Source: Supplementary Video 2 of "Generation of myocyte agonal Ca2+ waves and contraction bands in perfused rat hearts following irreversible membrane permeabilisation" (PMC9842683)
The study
The authors perfuse excised hearts from male Wistar rats (Langendorff method) with saponin, a chemical that permeabilises the outer membrane of heart muscle cells. They film calcium in cells just under the heart surface, in the left ventricle, and examine cell structure in separate fixed samples.

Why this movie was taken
It samples calcium at several times during 0.4% saponin perfusion. Cells are loaded with the calcium dye fluo4, shown in blue (brighter when calcium rises). Four panels, labelled by time since saponin perfusion began: a, 2 min (top left); b, 4 min (top right); c, 6 min (bottom left); d, 10 min (bottom right). Each is a separate short recording. Spinning-disc confocal, acquired at 100 frames per second, at 30 °C in solution with 0.3 mM calcium; playback speed is not stated. Scale bar 100 µm.

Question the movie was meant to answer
What does calcium do in individual heart muscle cells at each of these times, and does it differ between them?

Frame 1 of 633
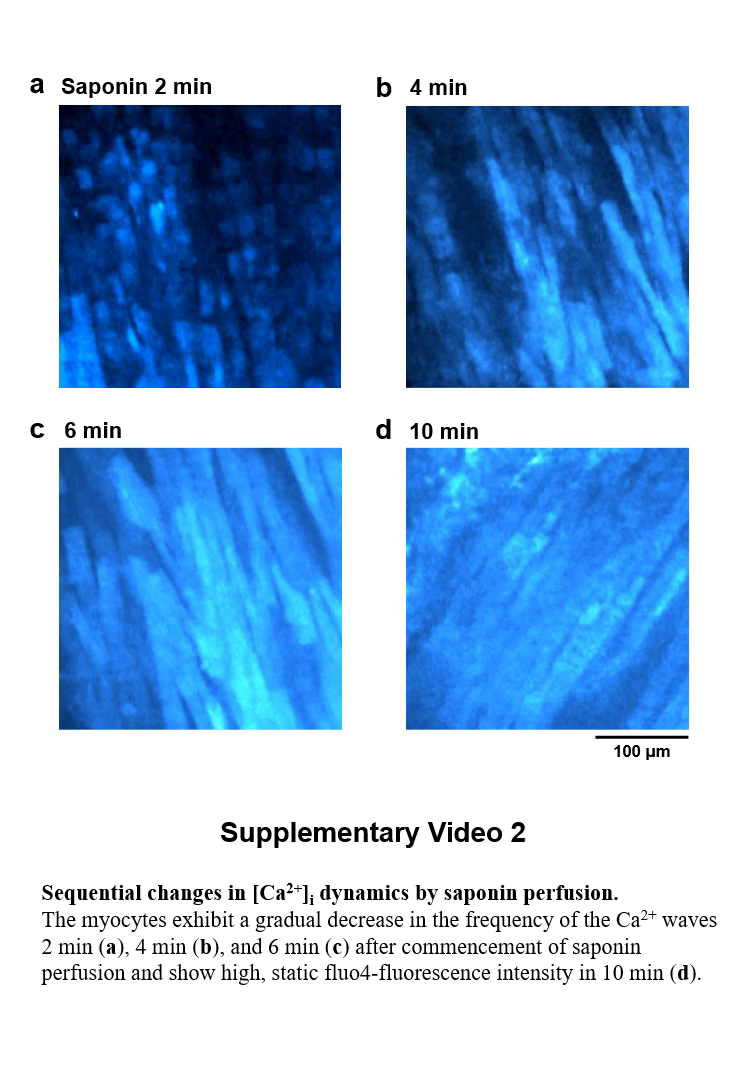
The ventricular myocytes just under the heart surface are long, branching cells joined end to end. In a healthy beat, depolarisation opens L-type calcium channels, the entering calcium triggers ryanodine receptors to release more from the sarcoplasmic reticulum (SR), and SERCA and the sodium-calcium exchanger then clear it, so neighbouring cells rise and fall together. Saponin extracts cholesterol from the outer membrane, and the resulting holes should let the 0.3 mM perfusate calcium flow down a steep gradient into cytosol normally held near 0.1 µM. An overloaded SR can then release spontaneously, and release spreading from site to site makes a calcium wave. The recordings test how long cells can sustain that cycle.

At 2 min, fluo4 reports low calcium in most of the tissue, with short, block-like bright segments that are probably waves caught partway along cells. At 4 min, whole elongated myocytes are bright beside dark neighbours, so calcium is being set cell by cell rather than by a shared beat. At 6 min most cells are raised, and at 10 min nearly all are, with grainy brighter patches and blurred cell borders. These are different fields, so brightness comparisons are approximate, and one frame cannot yet separate travelling waves from sustained elevation.

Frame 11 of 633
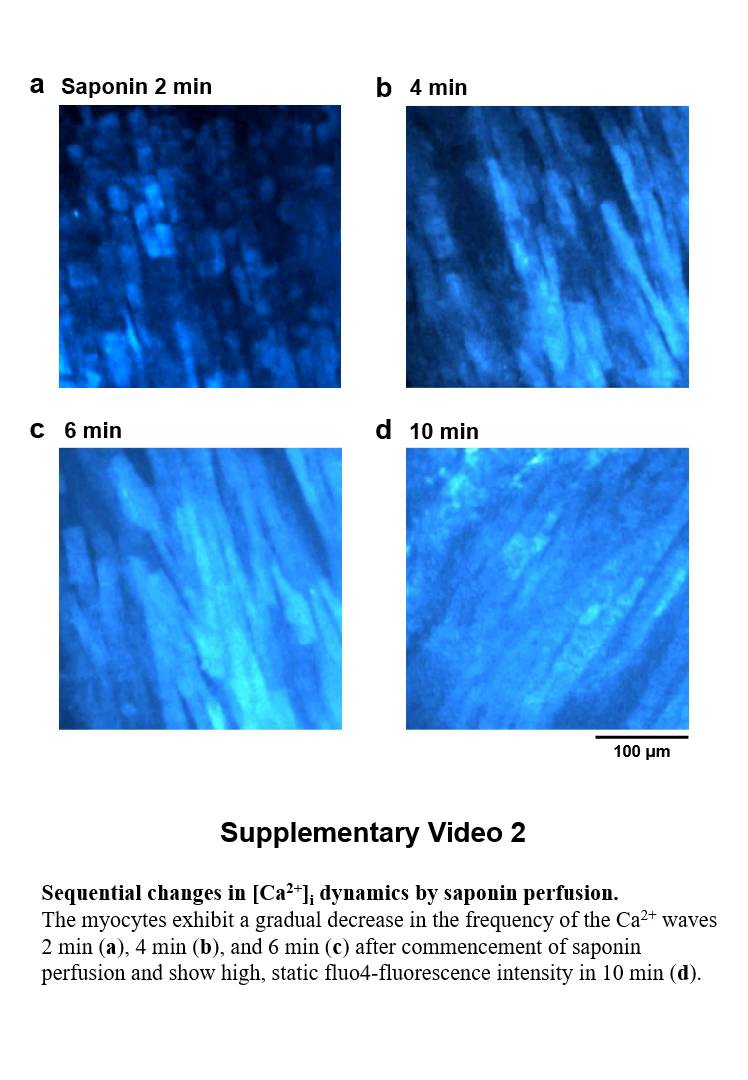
At 2 min the myocytes are cycling calcium: SR release fires in one stretch of a cell while another stretch is being cleared. In the brightest group of cells, high fluo4 signal shifts some 20 µm along the cell axis into neighbouring segments, and the raised cells at the field's edge dim while other segments brighten. This supports the earlier reading of waves caught partway. Each probably advances as calcium from one cluster of ryanodine receptors triggers the next. Neighbours change out of step, so no shared action potential is timing them. The dimming shows that removal still works, most likely through SERCA; in other saponin-skinned heart muscle, SR function is well preserved (PMC3337403). A thin streak that stays bright is probably not a wave.

The 4, 6 and 10 min panels do not change at all, not even by camera noise, so they are held still images and say nothing yet about whether calcium is steady or cycling in those cells.

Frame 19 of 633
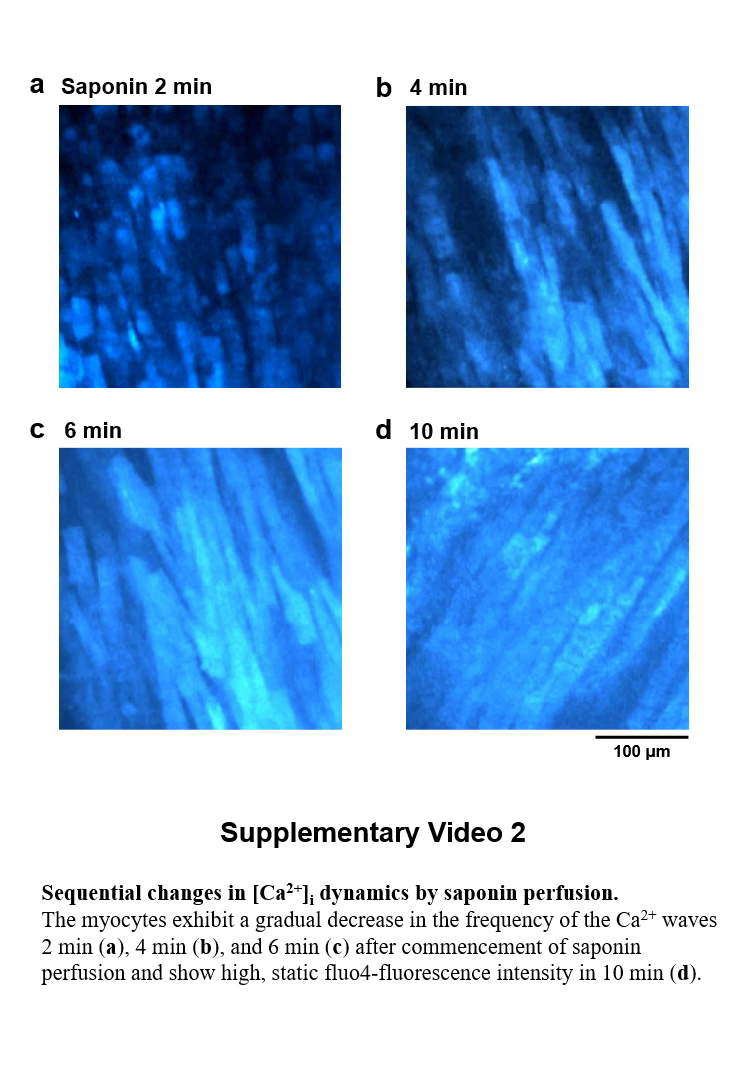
At 2 min, a myocyte near the edge of the field fires a new calcium wave. High fluo4 signal begins as a thin band across the cell and lengthens in both directions along its axis to roughly 40 µm, while its centre stays put. That is expected when one cluster of ryanodine receptors opens spontaneously and recruits clusters on either side. Entry through saponin holes along the whole membrane would more likely raise the cell evenly, though such entry probably loads the SR and primes it to fire.

In the brightest group, the paired segments at one end dim almost to background as segments just beyond them brighten, so SR release in some stretches overlaps with recovery in others. The brightest patches stay within narrow, cell-width strips, with no common front crossing the tissue, which argues against strong coupling of the waves between neighbours.

The 4, 6 and 10 min panels are still held images, so they cannot be compared with this firing.

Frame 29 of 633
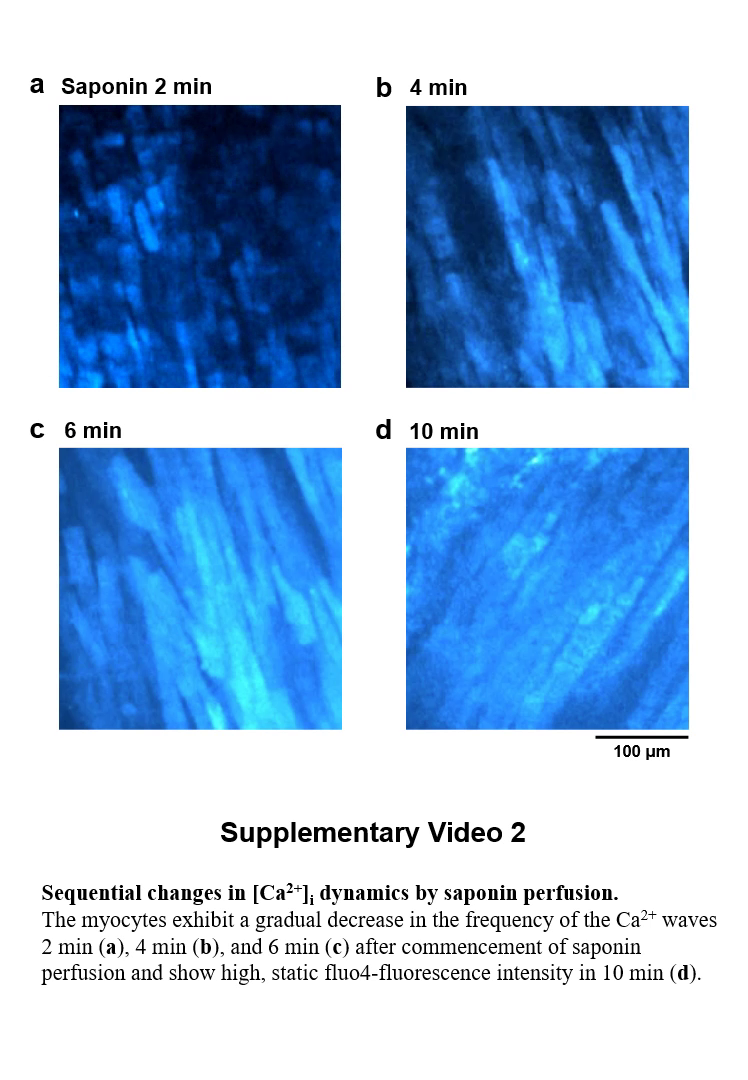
At 2 min, a calcium wave in one myocyte shows its full life cycle. Near the field's edge, a single short patch of high fluo4 signal lengthens along the cell, then separates into two patches moving apart with a dimmer stretch between them. The SR at the origin has probably finished releasing and SERCA is clearing the cytosol there, while the departing fronts recruit fresh ryanodine receptor clusters. Spent sites usually need time to refill and recover, which would stop a front from turning back.

In the brightest group, signal spreads some 40 µm along a cell from a very bright focus, and the focus fades as the new stretch fills. Another wave deeper in the field travels about 30 µm, then weakens, perhaps because SR load or excitability is lower ahead of it.

The thin streak called non-wave earlier stays bright while the cytosol beside it rises and falls, so it probably marks a small structure with persistently high signal and no waves. The 4, 6 and 10 min panels remain held images.

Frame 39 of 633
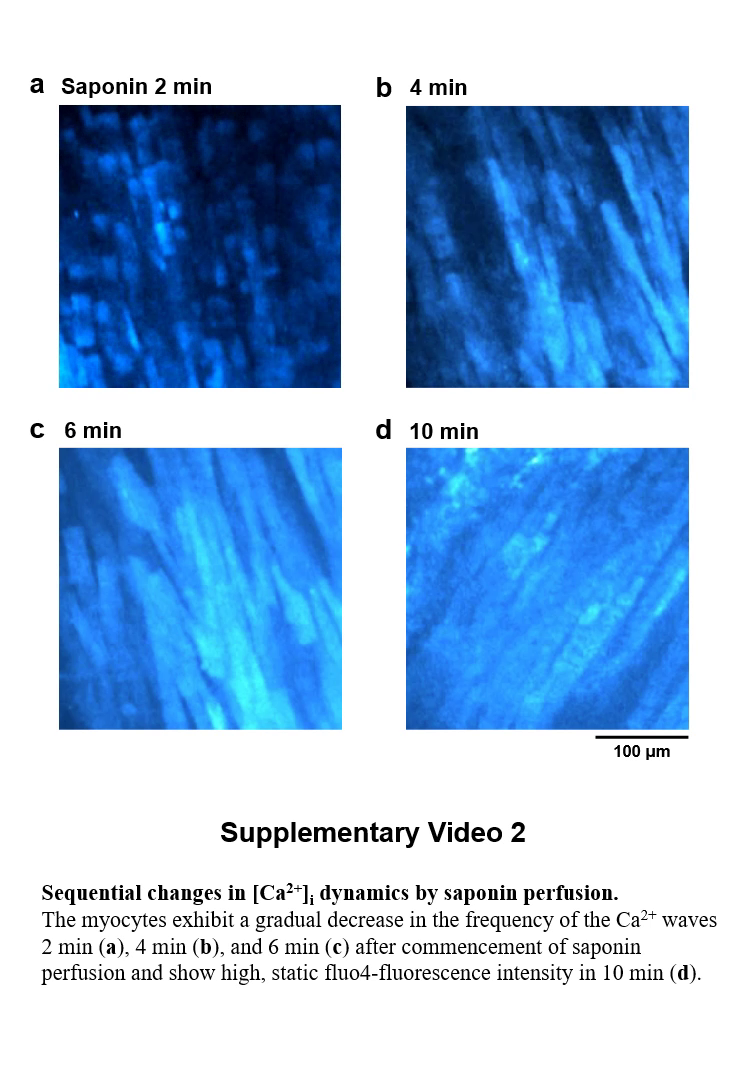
Calcium waves at 2 min keep restarting from the same places, so particular SR sites recover and fire again. Near one side of the field, a thin band of fluo4 signal across a myocyte thickens into a block, then parts into two patches roughly 40 µm apart along the cell axis. This is the same site that fired a wave some 18 frames earlier, so its release channels and SR store had recovered within that time. Another band ignites and widens higher along the same side.

In the brightest group, a small focus ignites beside the end of an already active stretch. The strip above it then fills, while the older stretch fades. Two waves may have met there; in other myocytes, colliding waves extinguish each other because each runs into recently discharged SR. The focus could also have been triggered by calcium from its active neighbour, but its timing alone cannot show this. Deeper in the tissue, another front advances about 30 µm, leaving dimmer cytosol behind as calcium is cleared.

The 4, 6 and 10 min panels are still held images, so their wave rate is unknown.

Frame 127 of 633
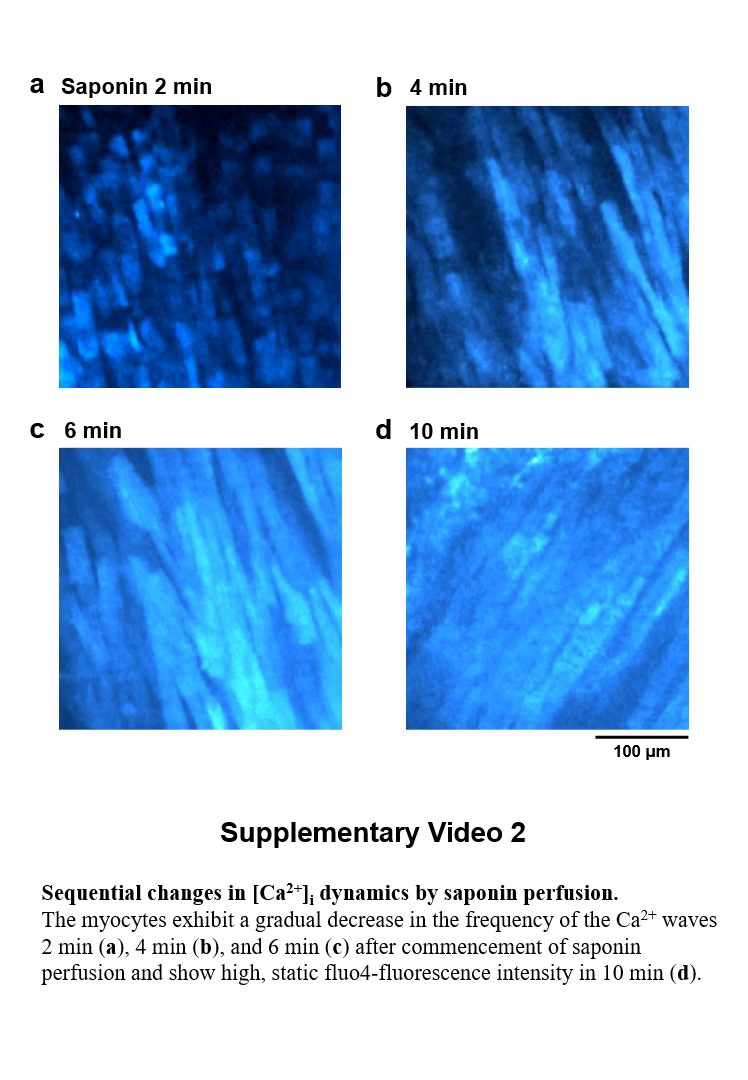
The 2 min myocytes fire repetitively: the same cells release and clear calcium again and again, without drifting toward silence or permanent elevation. In the brightest group, similar arrangements of high fluo4 signal return about every 19 frames, with small differences, and most of the tissue repeats at a similar interval. The SR there probably refills through SERCA and its ryanodine receptors recover until release starts again, so refilling and recovery, rather than a pacemaker, would set the rhythm. Calcium leaking through the saponin holes may keep that refilling going. Neighbouring cells have not become synchronised.

Several fronts now run 100 µm or more from a fixed origin at about 4 µm per frame. The next wave leaves that origin before the last has finished, so successive fronts share one strip roughly 80 µm apart. The short bright blocks are therefore narrow, closely spaced waves, not releases that all die after a few tens of µm.

The thin streak stays bright throughout. The authors' caption reports less frequent waves at 4 and 6 min, but those panels are still held images.

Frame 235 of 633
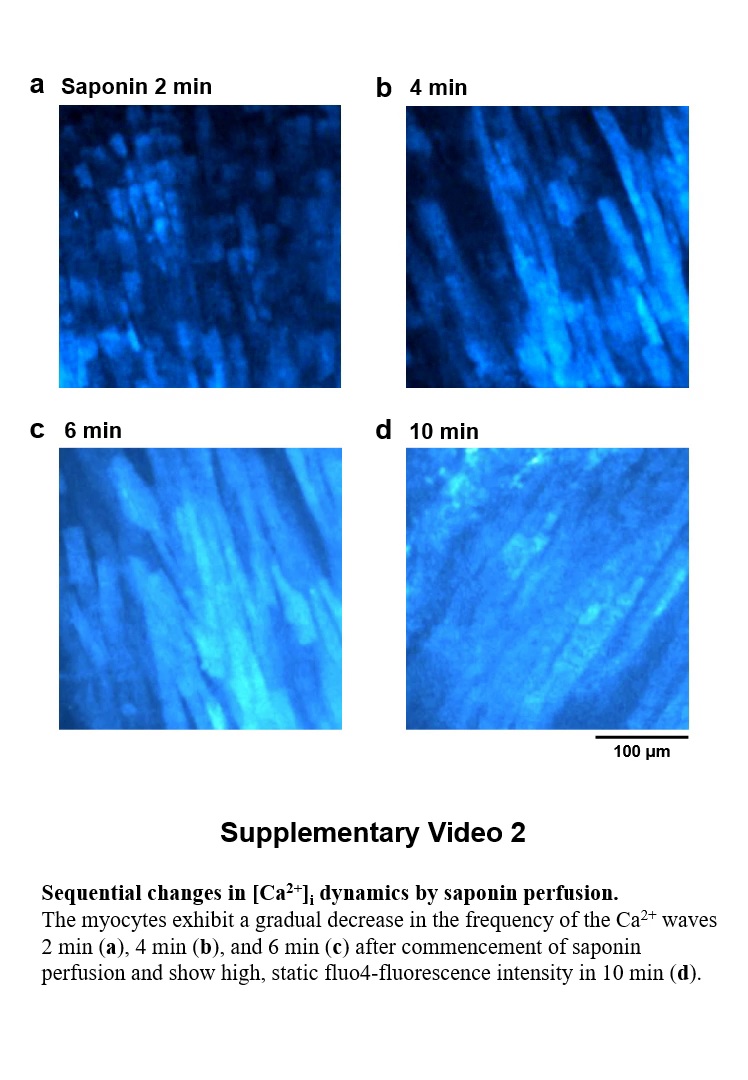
At 4 min, the myocytes are also cycling calcium in waves, releasing it from the SR and then clearing it. This recording starts only near frame 158, replacing the held image with an abrupt contrast change. The 6 and 10 min panels are still held.

In one long 4 min myocyte, raised fluo4 signal fades from the upper stretch, then spreads back roughly 60 µm along it. In another, a bright patch travels a similar distance along the cell. Most neighbours remain out of step, and dark stretches between waves show that removal still works. A stretch fires about every 36 frames, against about 19 at 2 min, and stays raised about twice as long, roughly 20 frames against 10 at half height. If both recordings play at the same speed, waves are rarer by 4 min, as the caption states. Slower clearance, which would delay both SR refilling and release-channel recovery, could explain both changes.

The 2 min panel jumps back to its start near frame 157 and then repeats frame by frame, so it adds no new physiology from here.

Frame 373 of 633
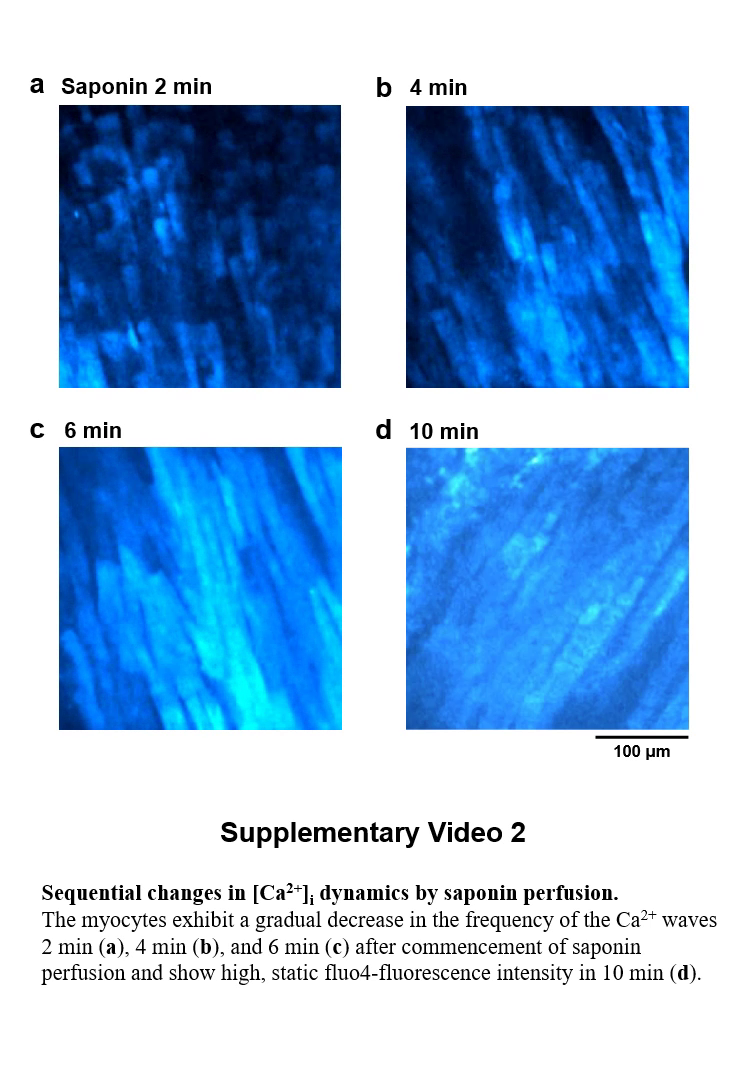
By 6 min the myocytes still fire calcium waves, but sparsely and with slow recovery. This recording begins near frame 316, again with an abrupt contrast change, so I compare patterns rather than brightness. One cell near the field's edge, raised at the start, clears over about 40 frames. A front runs tens of µm along a narrow neighbouring cell, and later a short patch lights in another cell and lengthens along it. A jagged edge of high calcium crosses a further group. Many cells change little, but those that fire show that the SR can still load and release. Membrane leak is probably burdening SERCA, which would slow clearance.

At 4 min, one front climbs steadily about 60 µm along a myocyte, while signal extends up another long cell and then fades there. The rhythm persists at about 36 frames until the recording ends near frame 313 and starts over.

The 2 min panel also keeps replaying the same recording. The 10 min panel is unchanged to the pixel and is still a held image, so the caption's description of static calcium cannot be tested yet.

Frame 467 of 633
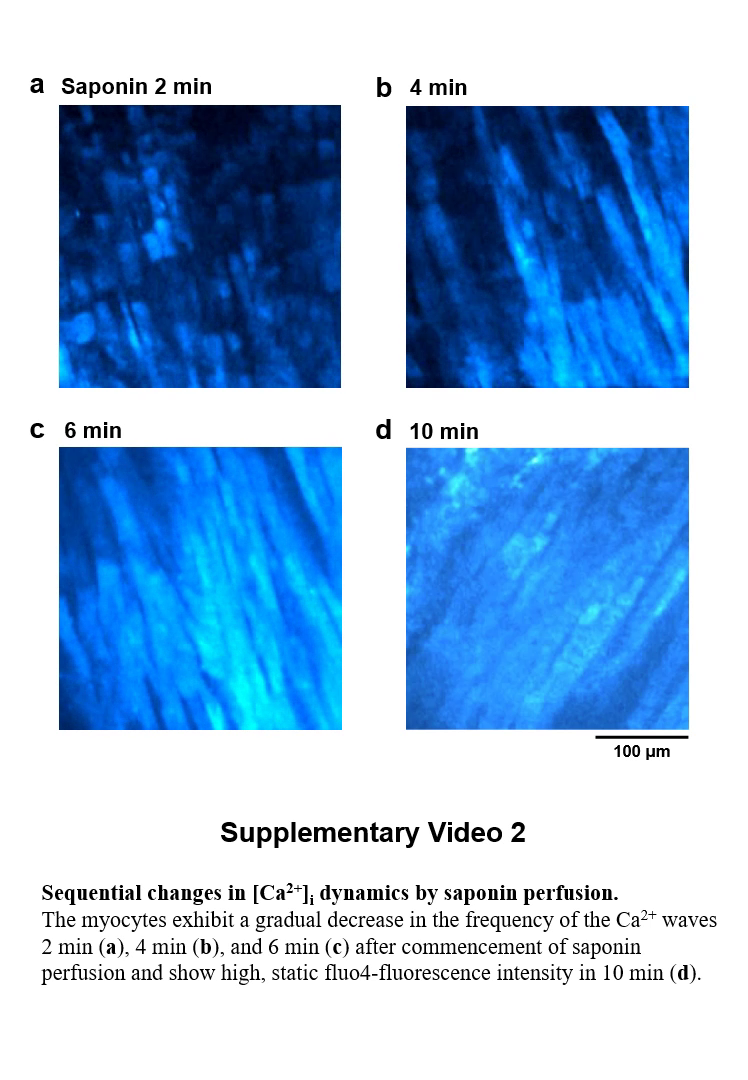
At 6 min, calcium waves still ignite at single points and fill whole myocytes. In a dark cell near the field's edge, a round focus appears near frame 393 and swells, then spreads both ways to roughly 90 µm over some 18 frames. Near frame 427 a second cell lights from a patch about 25 µm wide, and signal fills a strip about 130 µm long and 28 µm wide in ten frames. It stops at the cell's sides, as expected when SR clusters recruit one another inside one cell. The stretch behind the fronts then stays raised for tens of frames, so release still propagates while clearance has slowed. Another cell alongside lights about 18 frames later. About two fifths of the field never fires.

At 4 min, some neighbours release almost together. A small patch of fluo4 signal spreads across several adjacent cells, then travels roughly 100 µm along them as a ragged front with cleared cytosol behind it, and the starting area relights about 38 frames later. Calcium passing through gap junctions, or similarly timed SR refilling, could link this group. A long myocyte alongside carries its wave the opposite way, which argues against one shared action potential.

The 10 min panel is still held.

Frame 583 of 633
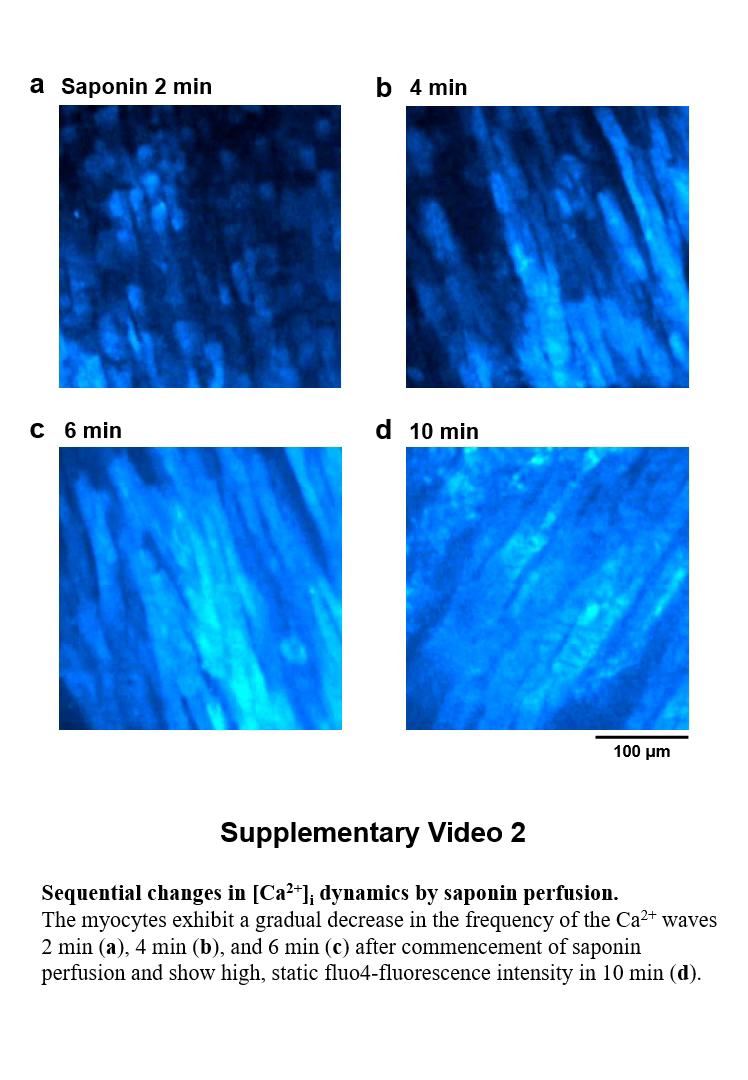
By 10 min the myocytes have stopped cycling calcium. This recording starts near frame 476, and although camera noise now shows it is playing, no stretch of tissue rises and falls over more than 100 frames. That spans nearly three 4 min cycles and outlasts the roughly 70 frames between waves in 6 min cells that fire twice. The fluo4 pattern stays fixed and nearly uniform, and the caption calls its intensity high, so this is sustained elevation. Calcium entry through the saponin holes has probably outrun removal, leaving the SR unable to refill or its release channels unable to recover, though near-saturated dye could hide small fluctuations. Coarse cross-bands in one bright myocyte may be contracture.

The 6 min recording restarts near frame 472, so the swelling focus at the field's edge and the later patch about 25 µm wide are the same two ignitions seen before. The patch's dimmer core fills within a few frames, so it is not a stretch that has already been cleared.

The 4 min recording restarts near frame 468. Within this pass the ragged front again crosses the same neighbours and a new patch lights near its origin, so this region fires preferentially.

